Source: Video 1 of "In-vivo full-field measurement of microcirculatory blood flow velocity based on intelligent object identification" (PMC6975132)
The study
The authors build an optical microscope for imaging capillaries in the skin of living human volunteers, and develop a method that finds capillaries with a neural network and measures blood flow velocity from video.

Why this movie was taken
It is the recording of a single capillary used to compare two ways of measuring flow, a spatiotemporal diagram along the vessel and tracking red blood cells by eye. The body site is not stated. No dye or label is used: the skin is lit at 420 nm, which red blood cells absorb strongly, so they appear dark on grey skin. Single grey-level panel. The camera is rated at 60 frames per second; the paper's tracked frames are 33 ms apart. The file repeats many frames, so playback speed may not be real time. No clock or scale bar is visible in the frames supplied.

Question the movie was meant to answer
Can red blood cells be followed in a single skin capillary, and along what path and how fast do they move?

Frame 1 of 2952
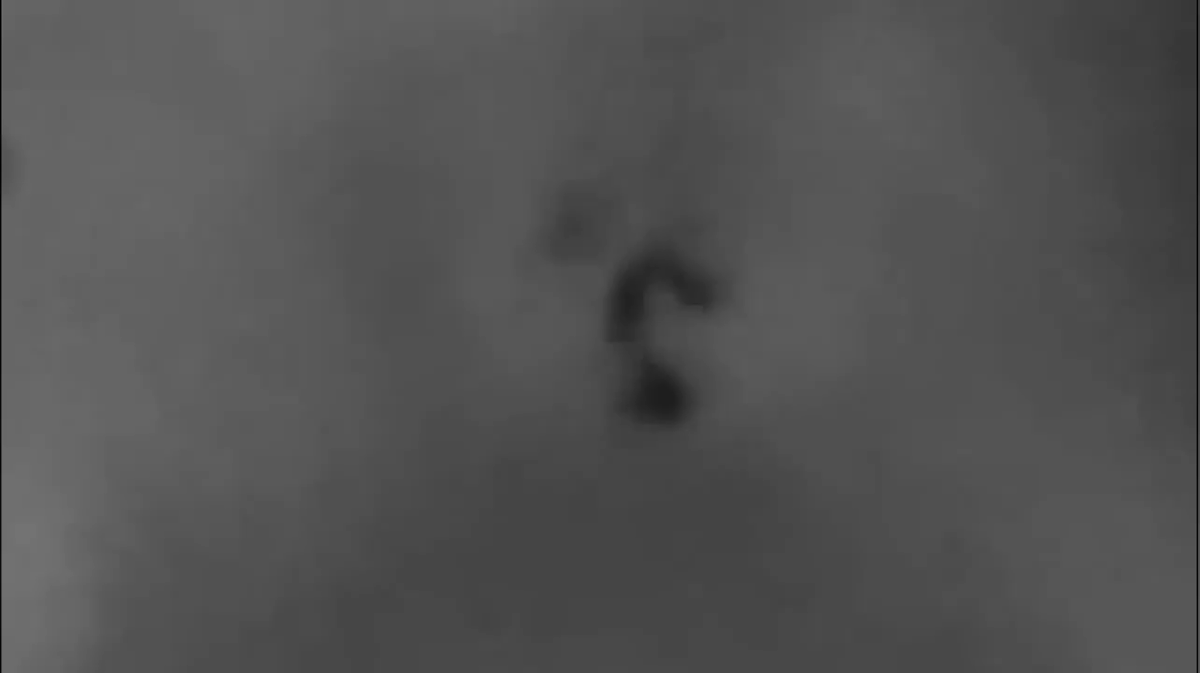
A single skin capillary is carrying red blood cells close under the surface of a living person's skin. In skin generally, each dermal papilla holds a loop of endothelial tube: an arteriole feeds one limb, blood turns at the apex, and the other limb drains to a venule. The tube is about as narrow as a red cell, so cells deform and pass in single file or short trains separated by plasma, giving up oxygen to the tissue around them. Haemoglobin absorbs 420 nm light strongly, so the dark shape maps the red cells, while the endothelial wall and plasma stay invisible.

Here red cells fill a hook-shaped stretch, an arch with one longer limb, and a denser, rounder mass lies just beyond that limb's end. The paler break between them may be a plasma gap, or a segment where the vessel dips out of focus; only movement can decide. The dense mass could be packed cells or a limb running steeply into the dermis, which puts more haemoglobin in the light path. The faint, blurred patch beside the arch is probably a deeper vessel.

The experiment asks whether cells and gaps can be followed along this path. One frame gives neither flow direction nor speed.

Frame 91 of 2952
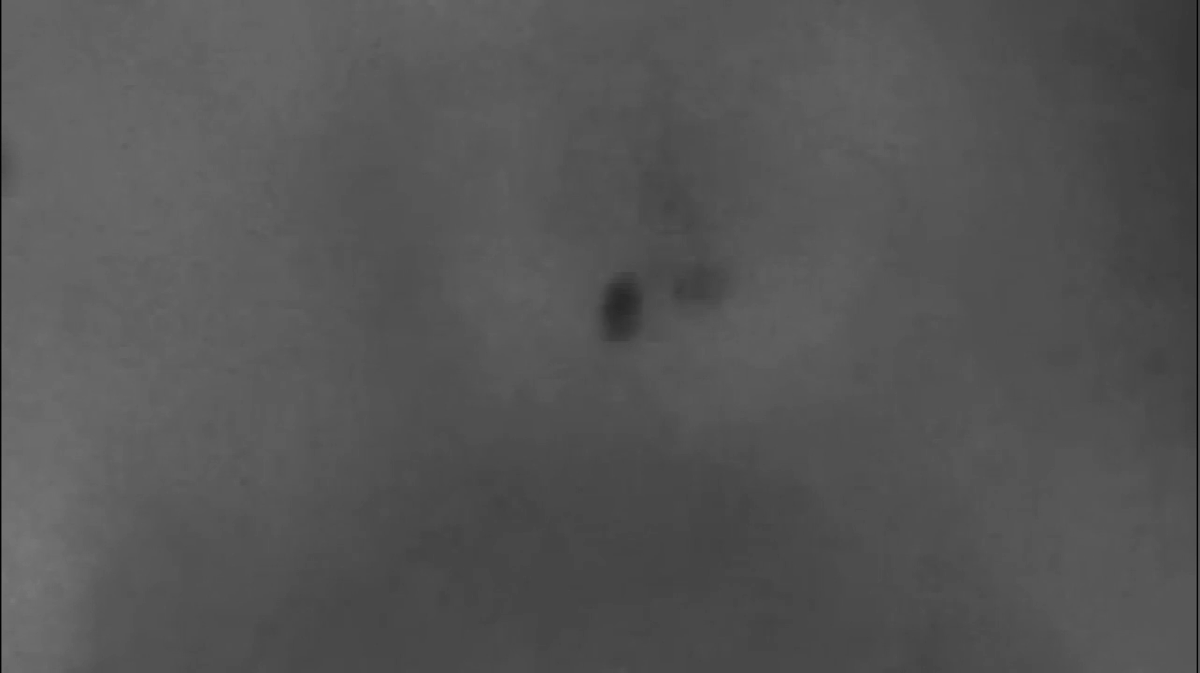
The capillary is passing red cells in separate trains, first in quick succession, and it now holds few of them: one compact group sits in the longer limb of the arch, a fainter one lies near the arch's far end, and plasma probably fills the rest. The dense mass has gone while the surrounding skin looks the same, so it was red cells in transit, not a fixed structure, although a steep bend there could have deepened their absorption.

During the interval, groups repeatedly appeared on the far side of the longer limb, reached the mass's position and turned up the longer limb. The path therefore continues round a second bend, making an S rather than a simple hook. The blurred patch comes and goes ahead of groups entering this outer limb, so it is more likely a deeper stretch of the same capillary than another vessel.

The last group can be followed in successive pictures, from the outer limb round the bend into the longer limb, while cells ahead of it leave the arch. Flow therefore runs from outer limb to arch. In microvascular networks generally, red cells divide unevenly at branches (PMC7571285), which could make such trains and gaps. Absolute speed still needs a scale.

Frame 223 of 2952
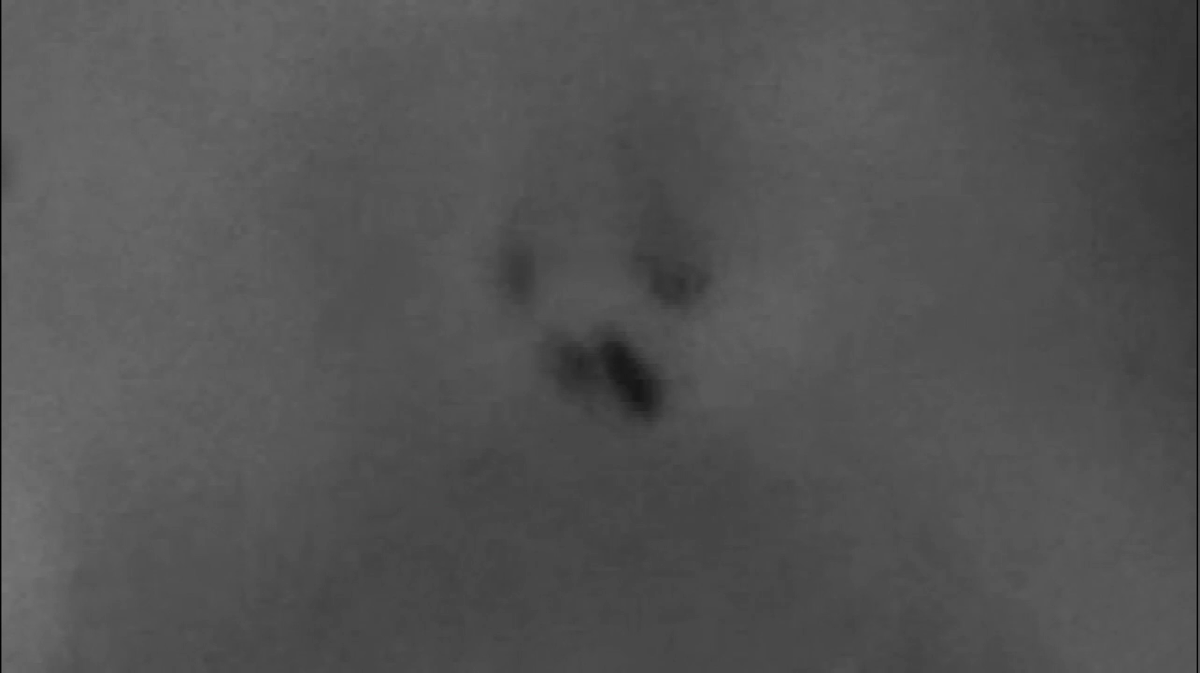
The capillary empties of red cells and then refills, and cells take the same route both times, outer limb to arch. The compact group in the longer limb rounds the arch, lingers at its far end and fades, and then the visible path clears. Much of that clear stretch is one picture held for about 25 frames, so the gap is shorter than its frame count suggests. The skin around it stays similar, so plasma, not lost focus, best explains the gap. Uneven cell supply upstream could cause it, as could a white cell: in capillaries, one that fills the tube moves slower than red cells, is transparent at 420 nm, and leaves few red cells ahead and a crowd behind (PMC5871877).

A small group then creeps down the outer limb to the second bend in short, even steps. A train follows and takes the bend, longer limb and arch within a few pictures, so flow speeds up severalfold as the capillary refills. Now groups lie in the outer limb, on both sides of the bend and at the arch's far end. This supports the S-shaped path. The bend is darkest again, so cells probably overlap in depth there.

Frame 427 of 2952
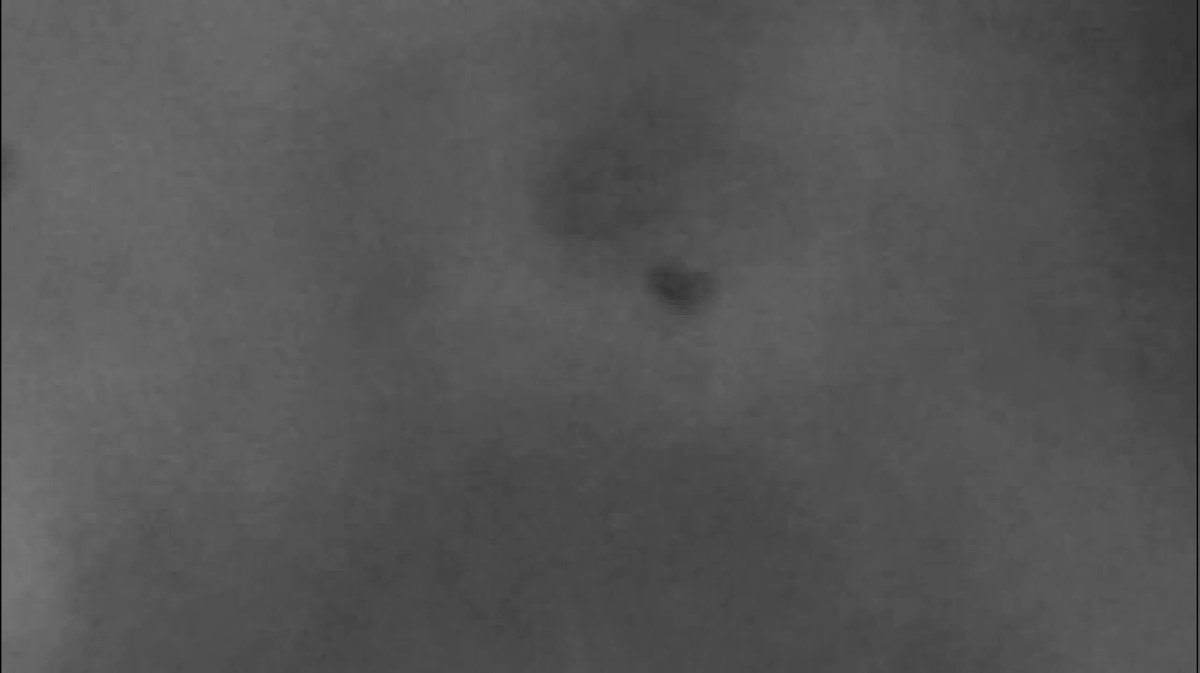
The capillary passes many short groups of red cells, then a long train that fills the whole visible path, and then almost empties. The train's rear can be followed in successive pictures as it leaves the outer limb, rounds the second bend, climbs the longer limb and withdraws to the arch. A small separate group follows the same route behind it and is now the weak group at the far end, where the vessel probably turns down into the dermis. Direction, outer limb to arch, is therefore seen directly.

This group needs about eight pictures to pass from the bend to the far end, whereas the train that refilled the capillary earlier needed only two or three. Flow has slowed severalfold, with cells ahead and behind slowing together. Cardiac pulsation, arteriolar tone or resistance downstream could each do this.

The blurred patch has returned while the limbs are clear. Earlier in this interval it joined the outer limb, so it is probably the deeper upstream feed carrying the next cells. Trains and plasma gaps thus seem to arrive from upstream, making red-cell delivery here intermittent.

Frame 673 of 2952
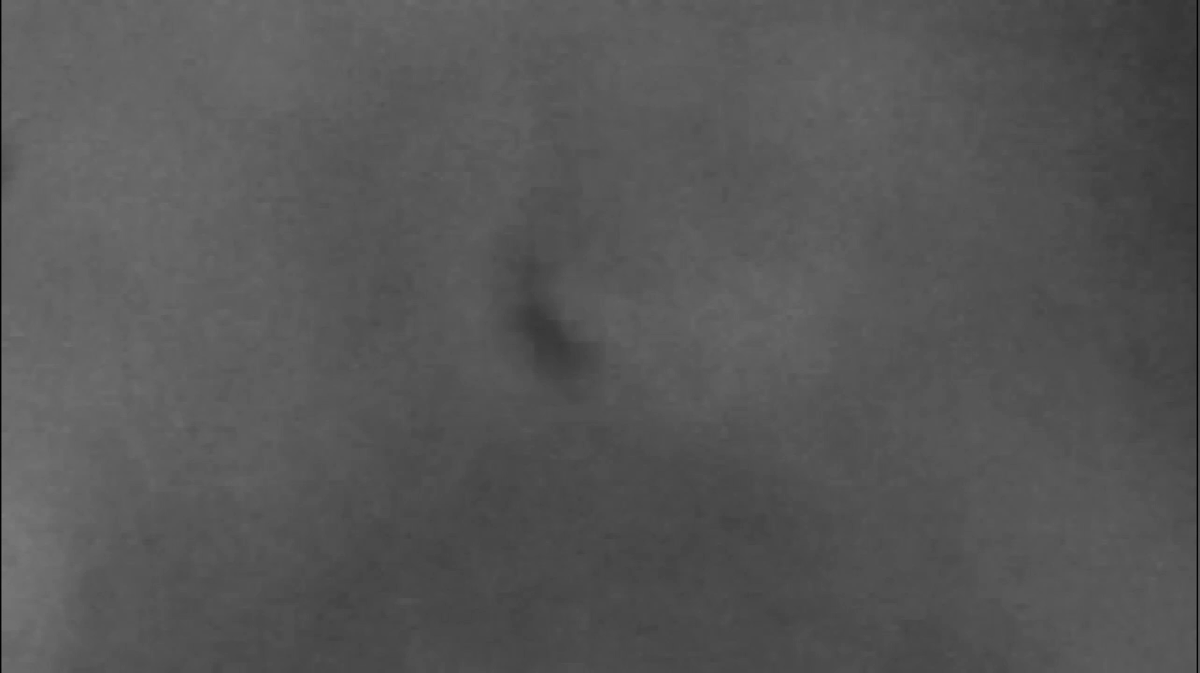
The capillary keeps delivering red cells in separate trains with plasma gaps between them. The cells in the upstream patch pass into the outer limb first, and the train they form crosses the bend, longer limb and arch within a few pictures, so flow has recovered from its slow spell. Short, spaced groups follow by the same route. Later a longer train fills the outer limb as far as the bend; it seems to pause there only because one picture is held for about 25 frames. It then crosses the arch, and its last cells fade at the far end.

The whole visible path, patch included, next clears for several pictures. The patch darkens before any cell shows in the outer limb, and one picture later a fresh train enters there, which strongly supports the patch as the feed. The longer limb and arch are still clear.

The current train is sharpest near the bend and fades upstream into blur, supporting a feed that rises from deeper dermis. Cells often look dark at the far end, probably because the vessel turns downward there and light crosses more haemoglobin; its present clearing rules out a fixed structure. Both train length and speed vary, so uneven cell entry and changing flow probably act together.

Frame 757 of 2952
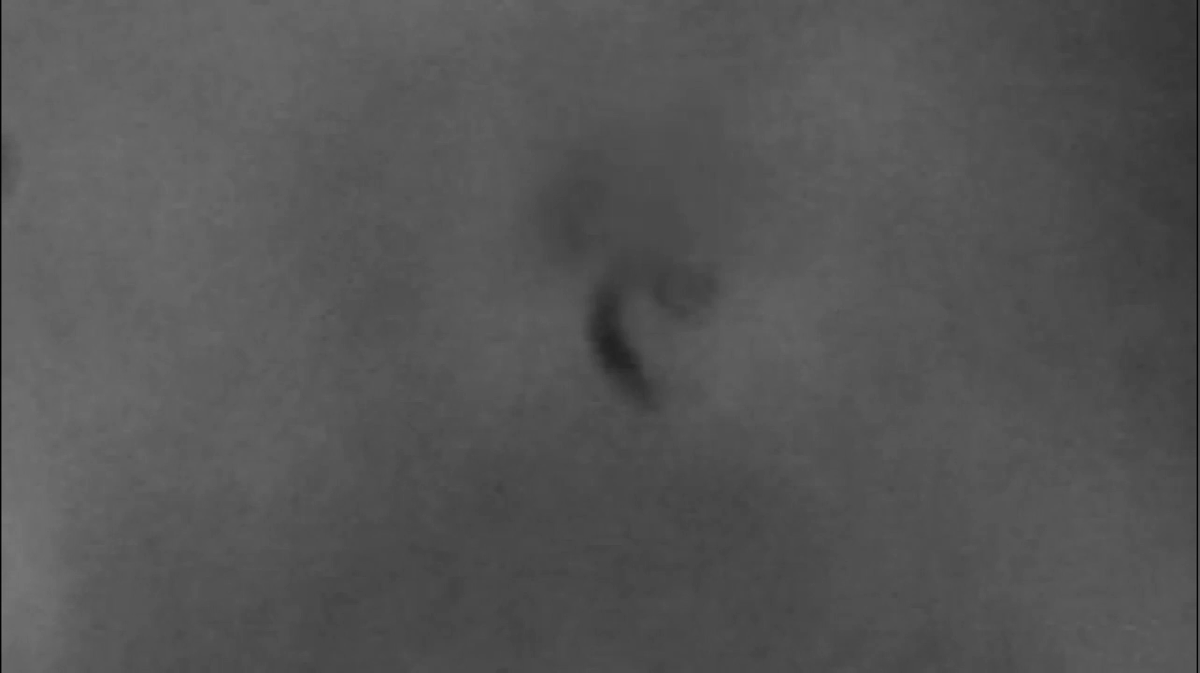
The capillary slows and then speeds up again, while its red cells keep to one route: outer limb, second bend, longer limb, arch. The train that filled the outer limb reaches the arch in about four pictures, with a short separate group close behind. That group then shifts only a little per picture as it rounds the arch and fades at the far end, so flow has dropped. Another small group comes down the outer limb during this slow spell, then takes larger steps through the bend, longer limb and arch.

Two longer trains then pass in quick succession. The first is already in the arch when the second reaches the bend one picture ahead of now; the second fills the longer limb, and the cells at the far end are probably the first one's tail. Steps are now about four times those of the slow spell. Trains can therefore replace one another within very few pictures.

Erythrocyte speed in human nailfold capillaries rises and falls with the heartbeat (PMC5643323), so pulsation is a candidate here; arteriolar tone is another. Cells again show in the blurred upstream stretch, so another delivery is probably coming.

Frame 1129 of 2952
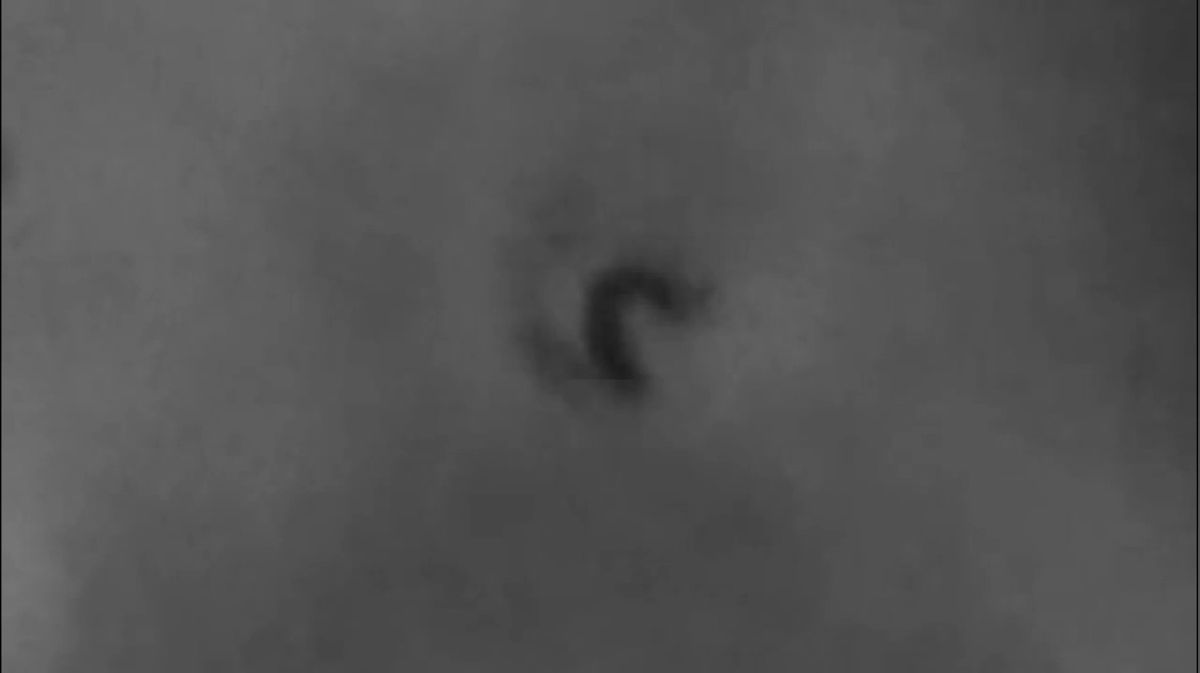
The capillary's red-cell content swings from almost none to nearly full, while the route stays fixed. Trains and short groups follow one another round the second bend and up the longer limb, then the path nearly clears, with a weak group lingering at the far end. More short groups follow, separated by plasma and spread over the outer limb, bend, longer limb and arch. Some may be only one or a few cells, which would suit tracking by eye, but there is no scale to tell.

The groups can be followed in successive pictures, always from outer limb to arch. Flow slows twice about midway through the interval: groups in the outer limb, longer limb and arch then all take small steps in the same pictures, and later all take larger ones. Shared changes of pace are what one unbranched tube should show, and they point to changing flow rather than a local catch. A further apparent standstill is only a held picture.

Red cells now run from the outer limb round the bend and over the arch, with fainter cells upstream, as expected for one continuous S-shaped vessel. Closer spacing of incoming cells, from uneven division at upstream branches or a change in flow, could fill it.

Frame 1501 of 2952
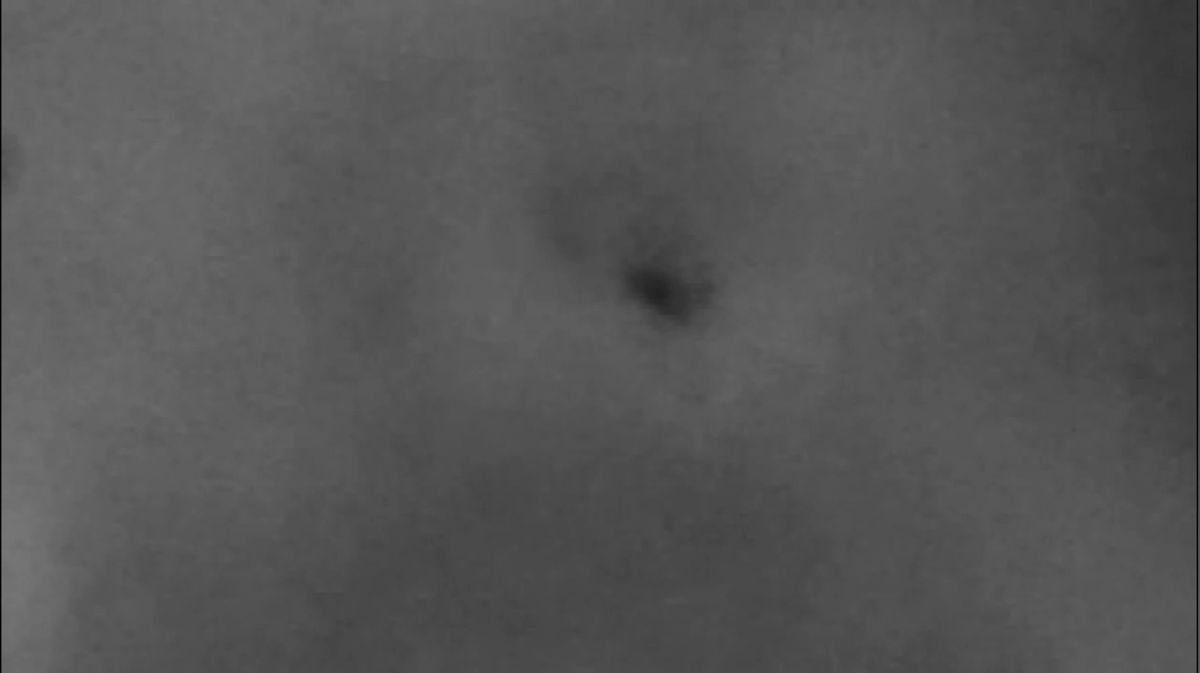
The capillary goes from nearly full to almost empty only at the end; for most of this interval red-cell groups follow one another closely, with short plasma gaps between them. The column first breaks in the longer limb, its front leaving through the arch while fresh cells gather at the bend. Groups then keep arriving from the outer limb, and several are usually in view at once.

Cells occupy the bend again and again, but each group goes on up the longer limb while another takes its place, so no cells are lodged there. Flow does slow for a while in the middle of the interval: a rod in the longer limb and a group in the outer limb then shift very little together, before both take much larger steps. That pattern fits a change of flow through the whole tube, from pulsation, arteriolar tone or resistance elsewhere, rather than a block at the bend.

A longer train finally fills the bend, longer limb and arch, and its rear withdraws through the arch. The group now at the far end is its remnant, its blurred outline fitting a descent into the dermis. Faint upstream cells persist, so perfusion probably continues despite the gap.

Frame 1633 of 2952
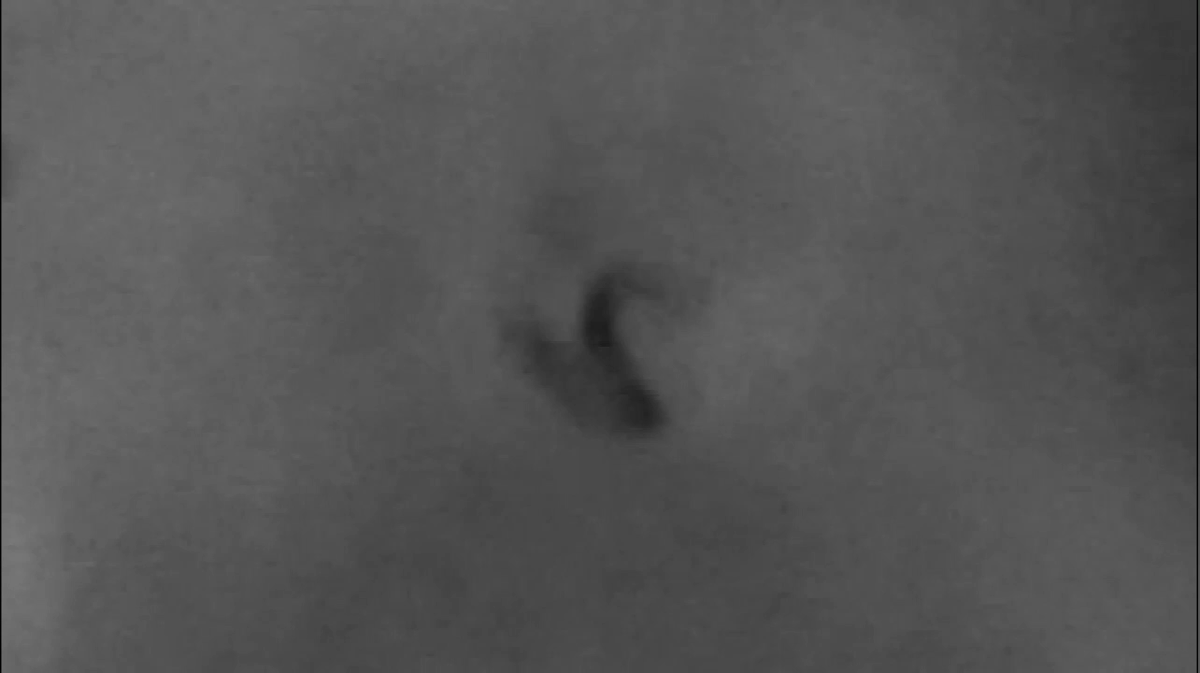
The capillary carries two small groups of red cells along its route, clears completely, then fills with a long train. The leading group starts low in the longer limb, climbs it and passes the arch to the far end. The second starts in the outer limb, nears the second bend, enters the longer limb and follows to the far end. The two keep their order in every picture, so flow from outer limb to arch is directly seen.

The second group appears to reach the far end in about half the frames the leader needed, but one picture is held for about 25 frames while the leader is high in the longer limb. Allowing for that, each takes about 20 frames from the lower longer limb to the far end, so their speeds are similar and no acceleration is shown.

The whole visible path then clears briefly. Faint cells return in the upstream patch, then in the outer limb and at the bend, and within a few pictures red cells run all the way into the arch. Each step is now larger than for the small groups, so flow probably rises as the train enters, along with cell supply. Pulsation or arteriolar tone could raise flow; uneven entry could supply more cells.

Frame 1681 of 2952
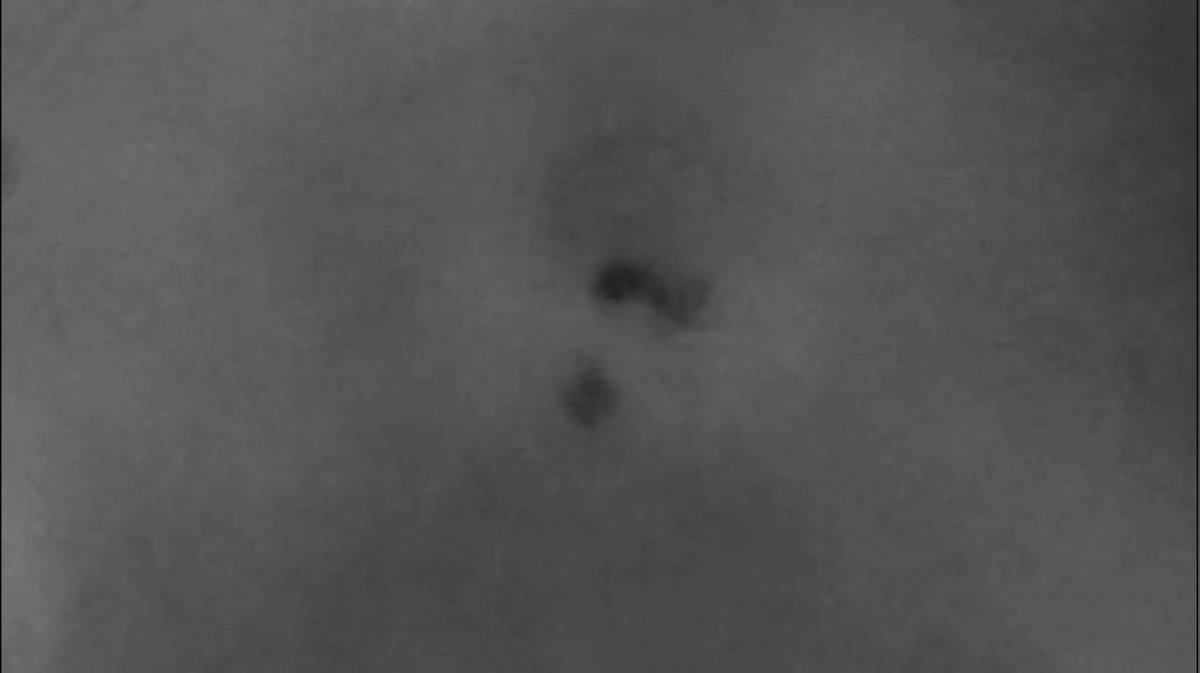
Flow through the capillary slows enough for individual red-cell groups to be followed in very small steps, again from outer limb to arch. The long train gives way to three groups separated by plasma. The rear group then creeps down the outer limb toward the second bend, while the middle one climbs the longer limb and rounds the top of the arch. Both keep their order and take small, similar steps, as expected when cells are carried through one unbranched tube.

The leading group barely shifts at the far end while the middle one closes on it. It is probably descending into the dermis, so its motion is partly hidden, or it is moving more slowly.

Just before this, the pattern changed much more over an equal number of frames, so flow dropped severalfold. The pictures differ throughout the slow spell, so it is not one held picture, though uneven spacing between pictures could still change the ratio. Cardiac pulsation, arteriolar tone or a passing obstruction downstream could slow it; erythrocyte speed is known to vary with the heartbeat in nailfold capillaries (PMC5643323). Speed therefore varies as well as cell supply.

